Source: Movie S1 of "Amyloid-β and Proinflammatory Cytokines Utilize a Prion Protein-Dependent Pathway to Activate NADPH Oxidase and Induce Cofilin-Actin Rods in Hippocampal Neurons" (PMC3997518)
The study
The authors work with cultured rodent hippocampal neurons. Stressed neurons can form bundles of cofilin and actin called rods in their neurites. The authors test whether proinflammatory cytokines and amyloid-β affect rods, and which signalling components are involved.

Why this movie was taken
To follow cofilin in living neurons after addition of the proinflammatory cytokine TNFα, rather than in fixed, stained cells. Neurons (embryonic day 18 rat, the paper's default) were infected 48 h earlier with adenovirus expressing cofilin(R21Q)-mRFP (red), a mutant cofilin used as a live reporter that can incorporate into rods. According to the authors' earlier work, it does not itself induce rods, nor do neurons expressing it form new rods from the light stress of imaging. Single panel, red channel only. Imaging began immediately after TNFα was added, with one frame every 10 min for about 8 h; elapsed time is printed at top left. Scale bar 10 µm.

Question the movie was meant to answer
Does the distribution of labelled cofilin in the neurites change during TNFα treatment, and if so when, where and how?

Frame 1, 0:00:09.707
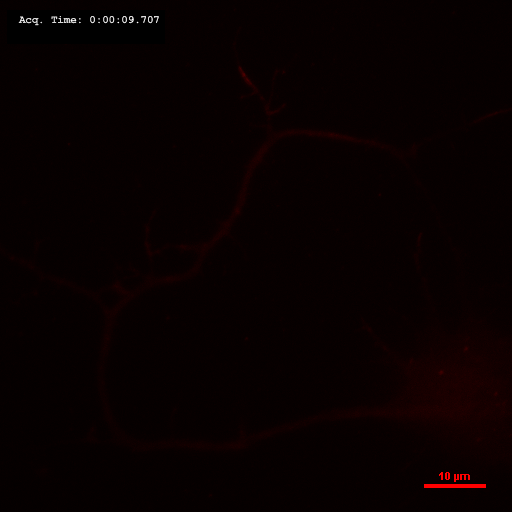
A hippocampal neuron keeps cofilin, a small actin-binding protein, mostly as a mobile pool that severs and recycles actin filaments; LIM kinase inactivates it by phosphorylating serine 3, and slingshot and chronophin reactivate it. Other work shows that when ATP falls or oxidants build up, dephosphorylated cofilin saturates stretches of filament and, helped by cysteine cross-linking, bundles them into rods that can block transport along a neurite. The experiment asks whether TNFα, acting on neurons over hours, pushes cofilin into that state. The R21Q reporter joins rods without seeding them, but binds ordinary filaments more weakly than normal cofilin (PMC3877059). A rod should therefore show clearly as a short, bright segment, whereas a diffuse signal says little about how much native cofilin sits on filaments.

Seconds after TNFα addition, the neuron holds no obvious rods. Reporter fills the long, curving neurite and its side branches faintly and smoothly, and a broad haze, probably the out-of-focus cell body, lies where the neurite begins, with a few small puncta. The branch points in the close-up carry no rod-like segments. One thin terminal branch in the far cluster has a brighter linear stretch several micrometres long; this could be an actin-rich tip or a rod that predates treatment, so it belongs to the baseline rather than to the response.

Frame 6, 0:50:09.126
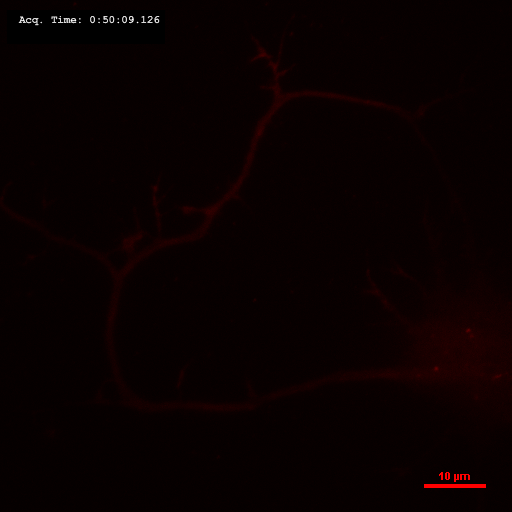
Fifty minutes into TNFα, the neuron has not built lasting rods, while its side branches remodel from one frame to the next as expected of ordinary actin turnover. The shaft stays smoothly filled. Reporter gathers briefly at the base of the far branch cluster, then at a spot further along the shaft, and each patch is gone ten minutes later. The short side branch that reached toward its neighbour brightens at about 40 minutes, then pulls back to a blunt stub. Such short-lived enrichment may mark fresh actin in small protrusions, where cofilin binds and severs ageing filaments, or simply a locally thicker process holding more soluble reporter. The bright terminal stretch noted at the start had dispersed by ten minutes, and a similar one on the branch beyond the far bend by thirty, so both were more likely dynamic than stable rods.

The shaft has brightened, from about 15% on its far stretch to nearly double midway along, probably from better focus or continuing reporter expression. Most signals near the cell body are round puncta that come and go; one streak about 2 µm long appears at the cell-body edge at 20 minutes and is gone at 30. If TNFα signalling is already acting on cofilin, it has not yet produced lasting bundles.

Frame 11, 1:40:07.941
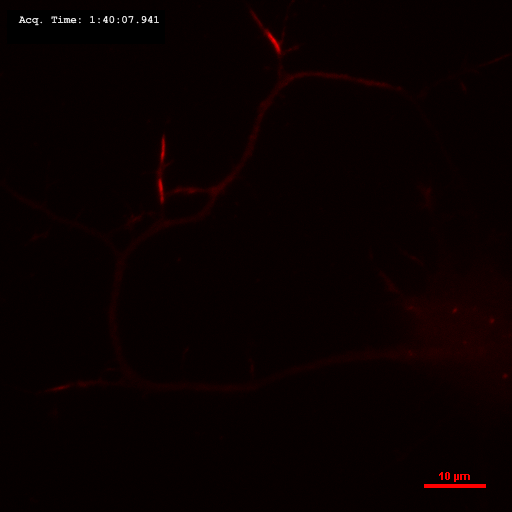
Between about 80 and 100 minutes of TNFα, the neuron begins to concentrate cofilin into rod-like segments, in its thin side branches first. The branch beside the bridge brightens along a short stretch at 1:20, more strongly at 1:30, and by 1:40 carries two separate segments, each about 4 µm long. A branch in the far cluster follows the same course, though its bright segment lies nearer the branch base at 1:40, so it either slid or dissolved and re-formed. A third, weaker segment appears on the branch at the shaft's lower bend. The main shaft stays smoothly filled; its brief bright stretch at 1:10 did not last.

Unlike the earlier patches, these build over successive frames, which fits cofilin saturating and bundling actin. Thin branches are probably favoured because local oxidants and activated cofilin build up in little volume. Actin-rich protrusions remain possible until the segments prove stable.

The stub described earlier has since regrown and meets its neighbour, so that retraction was temporary.

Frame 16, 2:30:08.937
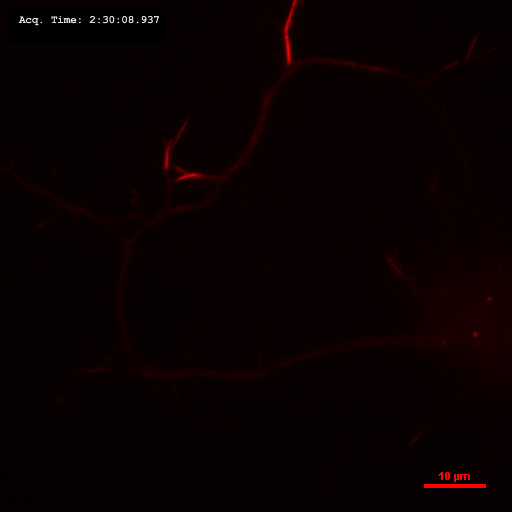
The neuron keeps concentrating cofilin in side branches and begins to do so at new sites, but the assemblies remain dynamic rather than locked into fixed rods. In the far cluster, the bright stretch passes from one twig to its neighbour by 2:00, then brightens and lengthens until, at 2:30, it runs about 10 µm from the branch base out of view. Beside the bridge, the two segments become one by 1:50, which then weakens, elongates and shortens again while its twig reshapes. The bridging branch pulls back at 2:10, touches its neighbour at 2:20, and by 2:30 carries a bright forked segment. New short segments flicker along the branch beyond the far bend from 1:50, strongest at 2:20, and weaker ones appear from 2:00 in two processes close to the cell body.

Such rapid reshaping suggests that actin is still turning over, so these are probably cofilin-rich bundles in motile branches, possibly rod precursors. The segment at the lower bend faded after 2:00, so the earlier suggestion of an emerging rod there is weakened. Recruitment at widely separated sites fits a cell-wide signal acting on local actin. The shaft stays smoothly filled without obvious dimming beside the bright branches, so cofilin capture appears local and the soluble pool is not visibly exhausted.

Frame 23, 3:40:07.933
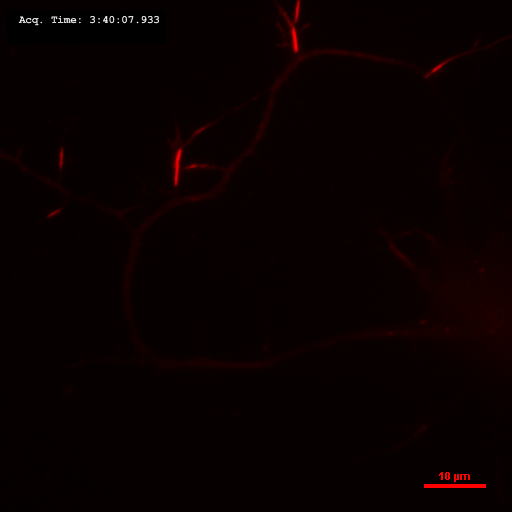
The neuron is now holding cofilin in more compact, longer-lived assemblies and forming them in more branches, which strengthens the case for rods. In the far cluster, a bright segment stays at the branch base throughout, while fine twigs sprout around it; by 3:40 the long stretch has become two segments with a gap between them. Beside the bridge, cofilin gathers into a straight segment by 2:50, which shifts and breaks up somewhat before ending about 6 µm long. The bridging branch fades until 3:20, as if the two competed for cofilin or actin, but regains a segment about 4 µm long by 3:40 while the straight segment is at its brightest, so independent turnover is more likely.

Segments also appear on two twigs of the left-hand neurite, one briefly at 3:00 and both by 3:40, and another strengthens on the branch at the far bend after flickering. A process close to the cell body gathers cofilin into a spindle about 6 µm long at 2:40, then frays into fine protrusions and re-forms, so enrichment there is less stable. This scatter suggests a neuron-wide signal crossing a threshold locally. The twigs remain motile, one extending a thin process toward the shaft by 3:40, so actin still turns over around the segments. The shaft itself has no lasting rod.

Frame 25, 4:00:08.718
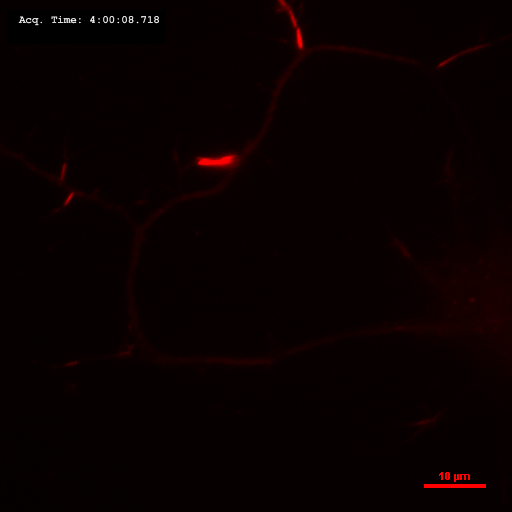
The neuron is now packing cofilin into its densest assembly so far, probably by merging smaller bundles. By 3:50 the straight segment beside the bridge has gone, leaving its twig faint, while cofilin fills the two neighbouring processes, which have drawn together into a bright fork against the shaft. By 4:00 the fork has closed into one thick bar, about 6 µm long and markedly wider than earlier segments, with a notched end that suggests strands aligned side by side, though signal saturation may exaggerate its width. Whether the older segment moved into it or dissolved and supplied its cofilin cannot be resolved at ten-minute spacing.

Both segments on the left-hand neurite now lie closer to the parent neurite, so they either slid inward, perhaps with retrograde actin flow, or re-formed there. The far cluster keeps its basal assembly, and weak segments reappear on the lower-bend branch. Cofilin capture is thus persistent regionally, while individual rod-like assemblies remain mobile.

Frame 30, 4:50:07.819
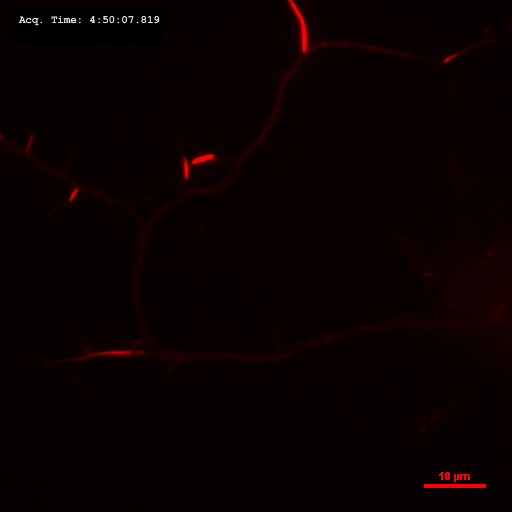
The neuron is now stabilising its cofilin assemblies, and they look more like true rods. The thick bar beside the bridge lost its notch after 4:10 and persisted as a single smooth, sharp-ended rod, shortening from about 6 to 4 µm. It may be packing more tightly or losing subunits from its ends; saturation hides which. From 4:20 a second rod, about 3 to 4 µm long, built in the neighbouring thin process and remained. In the far cluster, the two segments became one continuous rod by 4:20 that has lasted since.

The lower-bend branch, doubted earlier, gathered cofilin into a compact segment about 3 µm long at 4:20 that roughly doubled in length by 4:30 and persisted, so rod formation there was delayed rather than abandoned.

Turnover still differs between sites. On the left-hand neurite, one segment dissolved by 4:40 and another appeared farther along at 4:50, while its partner moved outward and then back, which argues against steady retrograde flow. The main shaft remains diffuse.

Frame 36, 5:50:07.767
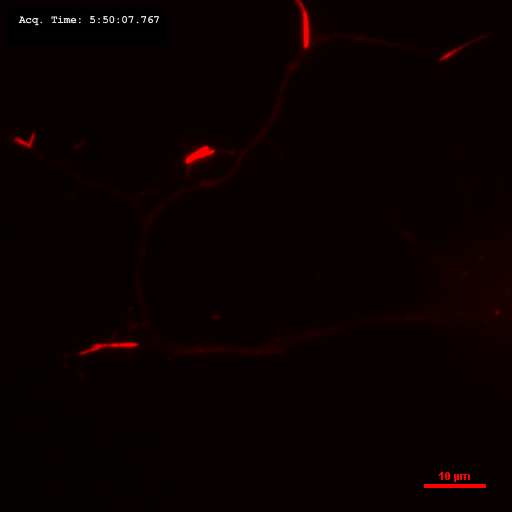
The neuron is now consolidating its cofilin into fewer, denser rods, probably because neighbouring bundles align and pack together. Beside the bridge, the two rods meet end to end at 5:00. The thinner one shrinks to a stub by 5:10, and from 5:20 a narrower strand extends from the thick bar toward the shaft. By 5:50 this strand lies alongside the bar, leaving a wide, notched bundle. Lateral packing fits, but the thinner rod could instead have dissolved and resupplied cofilin.

The lower-bend branch follows a similar course: a separate distal piece seen at 5:20 overlaps the main segment by 5:40, turning a tapered, 14 µm assembly into a sharper, kinked one of about 9 µm.

On the left-hand neurite, the inner segment is almost gone by 5:00, and at 5:30 a small segment appears on the twig opposite and stays. Farther out, a rod enters along the line of the parent neurite and, between 5:20 and 5:30, shifts or extends about 3 µm toward the cell until it meets a twig's rod in a V. It may occupy the neurite itself rather than a twig. The far stretch of the shaft dims while the stretch just past the lower bend brightens, so the soluble pool is changing unevenly rather than simply bleaching. The far-cluster rod persists.

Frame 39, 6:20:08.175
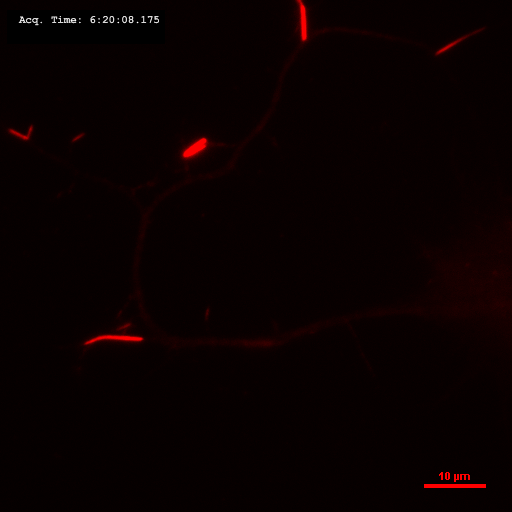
The neuron is now settling cofilin into its established rods while still holding small assemblies in other twigs. Beside the bridge, the extra strand lies so close to the bar by 6:00 that the two look like one thick rod about 4 µm long, but a slight notch at the shaft-facing end at 6:20 suggests that the strand is still distinct. This supports lateral packing without showing fusion. At the lower bend, the overlapping pieces become one smoothly bent rod of about 9 µm by 6:00 and stay joined, as expected if their filaments aligned and bonded. The far-cluster rod and the V persist, so large rods now outlast the reshaping of neighbouring twigs.

The small segment on the left-hand neurite's twig, present since 5:30, sharpens to about 2 µm by 6:20, and a similar one forms beside the lower-bend rod from 6:00. A small segment inside the bend swings through nearly a right angle by 6:10, probably carried by a moving process. Growth at these sites suggests that available cofilin is not exhausted, although the far shaft keeps dimming. Processes beside the cell body, lively until about 6:00, become faint and stubby by 6:20.

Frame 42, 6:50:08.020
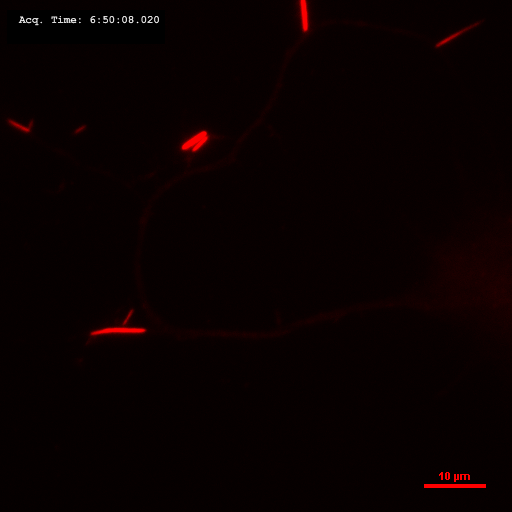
The neuron keeps its large cofilin rods, but the thickest one proves to be a bundle of separable strands. Beside the bridge, the strands part at the shaft-facing end until 6:30; by 6:50 they touch there and open at the opposite end instead, as two strands about 4.5 and 3 µm long. This seesaw suggests two stiff rods lying side by side, perhaps in adjoining processes, and pivoting against each other.

The lower-bend rod stays a single unit and straightens slightly, suggesting a stiff bundle that shifts with its branch. The small segment beside it swings upright by 6:30 and persists, whereas the one inside the bend fades by 6:40 and is gone at 6:50, so small assemblies can still dissolve. The far-cluster rod and the V remain.

The shaft dims by about a third over this half hour along its middle and far stretches, but not near the cell body. That gradient suggests that rods or slowed resupply deplete the far pool, though some focus loss contributes. Branches also grow quieter: fine twigs stop reshaping and the processes beside the cell body almost disappear. Rods may be tying up the actin and cofilin that protrusions need, but this is a guess, and dimming alone would hide some movement.

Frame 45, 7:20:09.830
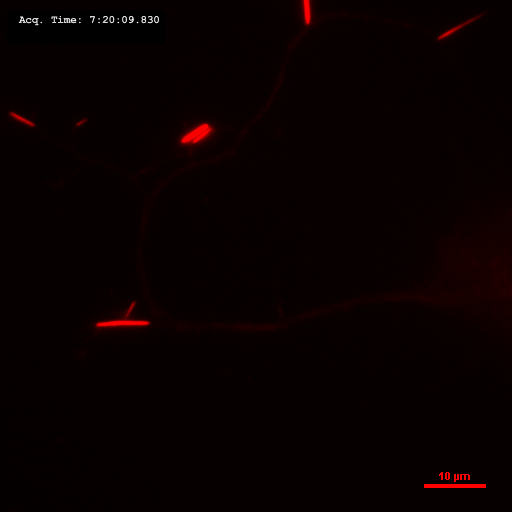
The neuron is now largely maintaining its big cofilin rods, while small assemblies can still disappear. Beside the bridge, the two strands stay distinct but swing from a splayed pair to nearly parallel, leaving a narrow gap. They most likely pivot as their supporting processes move, without fusing.

On the left-hand neurite, the V proves less stable than first described. Its short arm fades by 7:00 and is gone by 7:10, while the longer arm remains about 4 µm long; the lost cofilin may have returned to the soluble pool or joined that arm. The inner twig keeps its small segment.

The lower-bend rod straightens further with little change in length, consistent with a stiff bundle shifting with its branch. The far-cluster and far-bend rods also persist. Fine twigs scarcely reshape from frame to frame, so little protrusive activity now accompanies the rods. The dim shaft continues faintly past them, so rods coexist with a residual soluble pool, but transport is not measured here.

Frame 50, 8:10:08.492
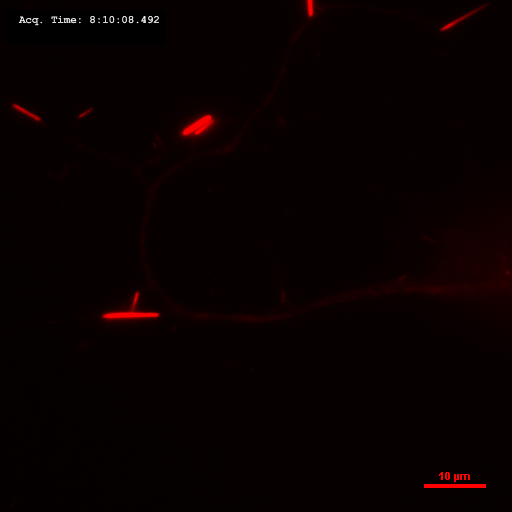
The neuron now maintains its established cofilin rods, and some slowly lengthen. All the rods shift together with the shaft and with background specks, so this is field drift rather than transport. Beside the bridge, the two parallel strands keep their gap, showing that close alignment alone does not make rods fuse. The outer rod on the left-hand neurite grows from about 4 to 5 µm, its inner neighbour from about 2 to 2.5 µm, and the lower-bend rod slightly, probably by adding cofilin-actin at their ends. The small segment beside that rod tilts more upright, so its twig probably still moves.

The soluble pool becomes more uneven. Between 7:20 and 8:10 the shaft near the cell body brightens by about half and the middle slightly, while the far stretch loses about half its remaining signal. This suggests that new synthesis or exchange restores cofilin near the cell body faster than it reaches the far neurite, though focus and the nearby field edge could exaggerate the fall. From 8:00 a few twigs stir again, and a short streak appears beside the cell body, but these are too weak to call rods.

Over eight hours, cofilin thus moved from mobile clusters into lasting rods. Without an untreated neuron, this movie alone cannot attribute that to TNFα.

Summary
Neurons normally keep cofilin mobile, recycling actin filaments. Other work shows that, under stress, active cofilin can saturate filaments and bundle them into rods. In this neuron, the cofilin reporter was mostly diffuse for the first hour, with short-lived patches in side branches. From 1:20 to 1:40, cofilin built linear segments in thin side branches. Until about 4:00 most of these moved, split, merged or dissolved while their twigs reshaped, so they were probably dynamic bundles or rod precursors; assemblies at the far-cluster base and far bend persisted from about 2:30 to 2:40, though their shape and brightness varied. From about 4:20, several became dense, sharp-ended and lasting, as expected of rods. Between 5:00 and 6:20, neighbouring pieces aligned or joined, most clearly on the lower-bend branch; beside the bridge two strands packed side by side but stayed separable. Large rods then persisted to 8:10 and some lengthened slightly, although small ones could still disappear. The main shaft never held a lasting rod. Its far and middle stretches dimmed strongly after about 5:50 while the part near the cell body did not, and twig reshaping fell sharply after about 6:20, with a slight revival at 8:00.

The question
Yes, labelled cofilin redistributes from a diffuse pool into linear, rod-like assemblies. The frames at 0:00 and 8:10 show the two states; 2:30 shows early, branched segments, 4:50 lasting rods in several branches, and 6:20 consolidation. Assembly begins at about 1:20 to 1:40, mainly in thin side branches, and stabilises widely from about 4:20. The movie answers when, where and how the distribution changes clearly for this neuron, at ten-minute resolution. It answers the role of TNFα only partly: there is no untreated neuron, pre-treatment period or signalling inhibitor here, and the reporter alone cannot show actin content or cofilin phosphorylation. Outside evidence helps: unstressed neurons with this reporter formed no new rods in two hours of imaging (PMC3877059), and in the paper's washout movie another neuron lost about 70% of its bright-segment area within an hour of TNFα removal, though that movie has no medium-change control.

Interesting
Cofilin forms lasting rods in thin branches while the shaft stays diffuse. Small volume, local oxidants or abundant dynamic actin could favour assembly there. Yet processes beside the cell body are also thin and gather cofilin, but never keep a rod, and the washout neuron carries bright segments along main neurites, so calibre alone is unlikely to decide. The pattern is clear here; the cause is a guess. Imaging redox and F-actin reporters alongside cofilin would test it.

Early assemblies are mobile, branched or tapered, whereas later ones are compact and straight; the lower-bend rod goes from tapered at 4:50 to bent at 6:20 and straight at 8:10. This could mean cross-linking and stiffening. I am moderately sure of maturation, less of its mechanism. Photobleaching recovery at early and late times, with oxidation-resistant cofilin, would test it.

As rods mature, the soluble signal fades with distance from the cell body and twigs fall quiet. Rods may deplete local cofilin and actin or impede resupply, or the neurite may be thinning; late focus loss and the field edge also contribute. The gradient is measured, but my confidence in the cause is low. A volume marker, z-stacks and tracking of mitochondria or vesicles would separate these.

